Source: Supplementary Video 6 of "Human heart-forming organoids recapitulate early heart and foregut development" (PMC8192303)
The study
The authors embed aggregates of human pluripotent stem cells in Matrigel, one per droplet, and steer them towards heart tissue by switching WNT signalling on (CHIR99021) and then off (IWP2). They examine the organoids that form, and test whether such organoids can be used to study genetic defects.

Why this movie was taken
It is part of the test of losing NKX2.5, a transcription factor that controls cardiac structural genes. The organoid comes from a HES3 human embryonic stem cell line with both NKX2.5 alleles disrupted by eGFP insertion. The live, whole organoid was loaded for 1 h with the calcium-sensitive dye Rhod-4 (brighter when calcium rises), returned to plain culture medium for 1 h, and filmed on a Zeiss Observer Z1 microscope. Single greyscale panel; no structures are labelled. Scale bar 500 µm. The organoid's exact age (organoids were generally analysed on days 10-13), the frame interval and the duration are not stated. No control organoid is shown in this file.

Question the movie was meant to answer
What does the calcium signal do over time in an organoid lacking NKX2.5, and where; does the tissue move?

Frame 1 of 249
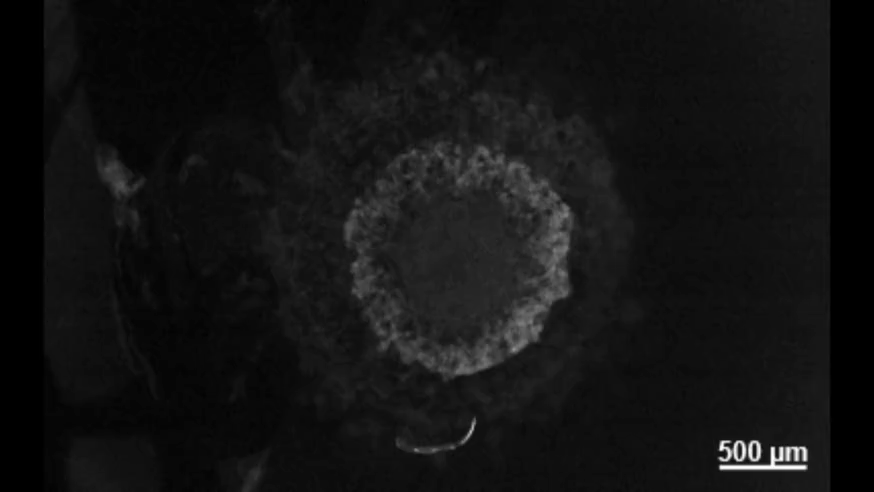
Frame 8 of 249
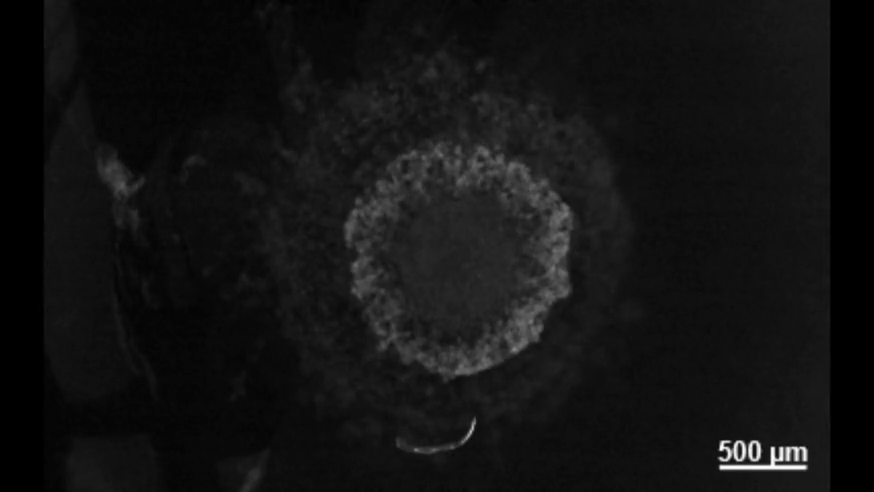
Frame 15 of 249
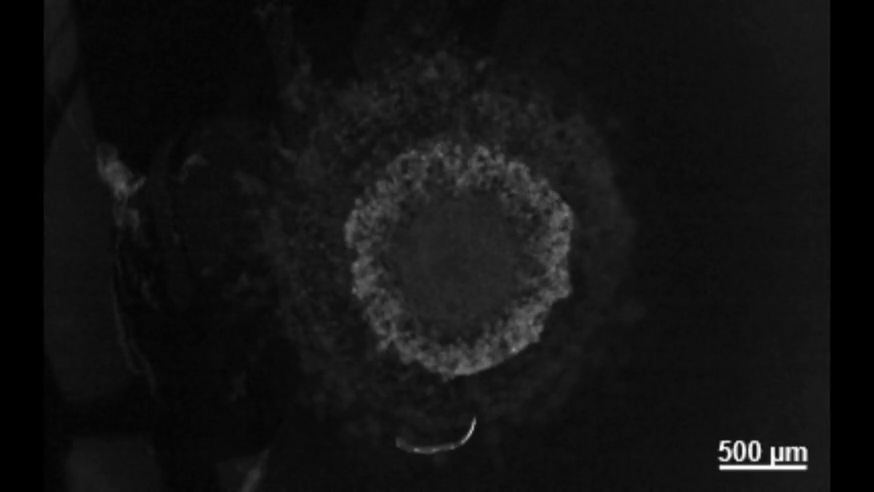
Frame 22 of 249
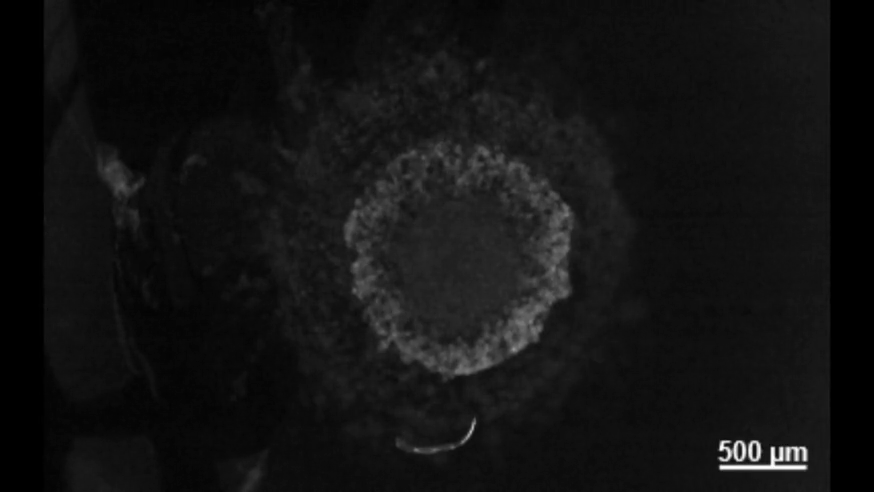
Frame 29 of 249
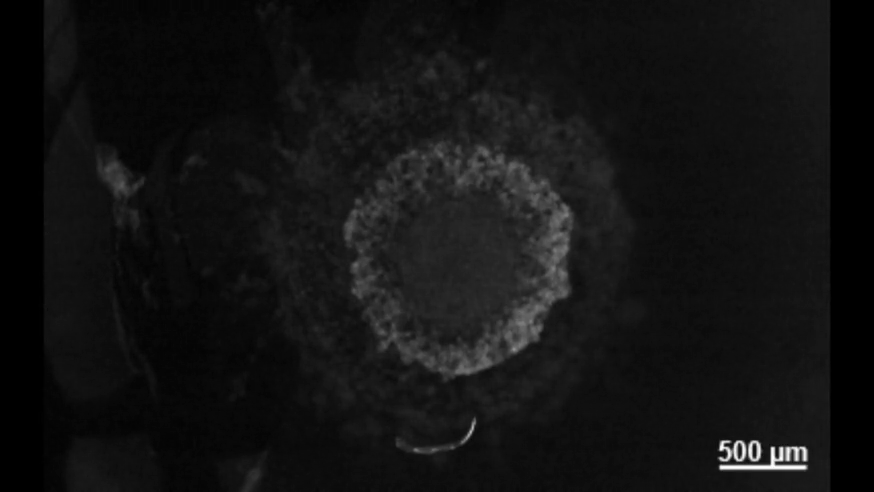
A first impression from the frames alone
One calcium wave circulates around an NKX2.5-null organoid for the whole movie. Seen: the site of highest calcium moves counterclockwise as viewed and returns about every 28 frames, for about 8.7 laps, without reversal, block or a second source; the kymograph shows the matching repeated bands. Known: rings of human stem-cell-derived cardiomyocytes can sustain spontaneous re-entrant waves, and reduced connexin 43 and poorly synchronised calcium have been reported in NKX2.5-null monolayers. Inference: a closed ring around an inexcitable core can trap re-entry, which would set the beat without a fast pacemaker and hide any slower one by overdrive. An ordered full-ring wave also shows that coupling is not lost in this tissue. Another organoid in the same study also beats circularly, so genotype need not be the cause.

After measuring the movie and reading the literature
One calcium wave circles a mutant heart organoid
In the one filmed heart organoid lacking the gene NKX2.5, a single calcium wave runs round the muscle ring almost nine times without stopping, a pattern the paper already calls typical of normal organoids; it is probably a self-sustaining loop, but no test that could prove this was done.

The decisive tests for re-entry, cutting the ring or resetting the wave with a stimulus, cannot be run on a recorded movie, so the mechanism below is inferred.

What is seen is clear. In the single NKX2.5-null organoid filmed, calcium does not rise everywhere at once. One crest travels counterclockwise round the muscle layer and returns every 28.5 frames, 8.7 times in the file. Delays around the refitted ring all have one sign and add up to one period. This holds in 8 of 8 lap-long windows, and all 24 sectors share the same period to within 0.1 frame. Shuffled frames and an empty ring give far smaller, rougher signals.

The pattern is not specific to the mutant. The control described as circular also winds once, though one sector is dim. The control described as having an initiation point shows fronts leaving its left side both ways and no net winding in the period fit, although its weak right side makes single frames unreliable.

Re-entry is the likeliest cause, about 80%. Three things hold it back. The wave slows at the same place, near 210 degrees, in 8 of 8 laps; a focus with one-way block there is not excluded. The shape of the calcium transient does not distinguish the circular control from the focal one. And the muscle is a half-shell closed behind the core, so the wave's pivot may lie on the unseen side. The first reader's claims about replacing or hiding a pacemaker are untested. Its claim about coupling survives only as phase-locking in this organoid: high lag-corrected correlation (0.98) also arises between uncoupled oscillators of equal period.

The paper already calls circular beating typical and null beating similar to controls. None of the figures I opened, including both KO figures, plots calcium. Spontaneous re-entrant waves in human cardiomyocyte rings, with the same split into circulating and focal rings, were published in 2020. What remains new is a measurement in one organoid.

One side point is worth keeping, at low odds. Null monolayers, described in the paper cited for this KO line, scored low on same-time correlation between distant regions. In this organoid that score is 0.02 a quarter-ring apart despite a shared rhythm, so travel delay can look like asynchrony. But both control organoids score low too (0.18 and 0.27), so it does not separate genotypes here. Winding and delay scored in many matched null and control organoids, with the frame interval recorded, would be needed.

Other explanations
1. One pacemaker with one-way block beside it, the wave dying after almost one lap as the next beat fires (about 12%). For: a repeatable slow spot near 210 degrees; not excludable without perturbation. Against: the excess delay there is only about 0.6-1 frame of 28.5; needs beat interval to match lap time for nearly nine laps.
2. A focus on the unseen back shell driving the rim (about 4%). For: shell closed behind. Against: a symmetric back focus gives zero winding. A rotor on the back is still re-entry and is counted in the main explanation.
3. Phase gradient among independent oscillators (about 3%). Against: periods agree within 28.44-28.52 frames in 24 of 24 sectors and winding is 1 in 8 of 8 windows. Beat-to-beat jitter is shared between neighbours (r 0.84 at 15 degrees) but not at 90 degrees (0.07); light scatter may inflate the near value, so this does not decide.
4. Artefact such as drift, flicker, compression, repeated frames (<1%). Against: checks, and Video 3 giving a different pattern.
5. Loss of NKX2.5 causes rotation: not supported; 1 of 2 controls rotates and the paper calls it typical. One KO movie gives no frequency.
6. Two colliding fronts missed by slow sampling: unlikely; Video 3's split fronts are resolved at 15 frames per cycle against 28 here (frame intervals unstated).

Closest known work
Nearest, opened: PMC8192303 (source): circular beating typical in controls, KO 'similar'. Same pattern; not measured or called re-entry.
PMC7070090 (opened, passages): human iPSC-cardiomyocyte rings spontaneously carry re-entrant waves, 83.8% of 204 with one or two at day 6; a zero-wave class has a focal start and collision. Same dynamics and classes; purified cells round a plastic pillar, no knockout.
PMC5893543 (Anderson et al., opened, passages): NKX2-5-null monolayers, R2 between regions 1.3 mm apart 0.23 against 0.69, GJA1 protein reduced. Source's KO line cites this paper; 2D, different age.
PMC10487652 (opened, mostly abstract): NKX2-5-null hiPSC cells with strong connexin 40 and 43, the opposite.
PMC9054831 (opened, passages): NKX2-5-mutant heart organoids, calcium in plated cells, no wave maps in passages read.
PMC7031392, PMC10850789 (abstracts only): circulating waves in human cardiac rings and closed loops.
Left as new: only the measurement, in one null organoid, of winding, steadiness and a fixed slow spot.

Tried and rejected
Off-centre first ring, refitted. Winding alone as a test: 3 of 5 shuffles give 1. Best-lag correlation as proof of coupling: same-period uncoupled oscillators also give 0.98. Lack of a flat trough as proof of re-entry: the controls do not follow it. Frame-by-frame winding in Video 3: noise. Local motion: first run failed, second recovers only 40% of a planted shift. Speed, beat rate and period comparison between movies: frame interval unknown. Genotype effect: one KO movie, one control does the same. Last literature search refused at the limit.

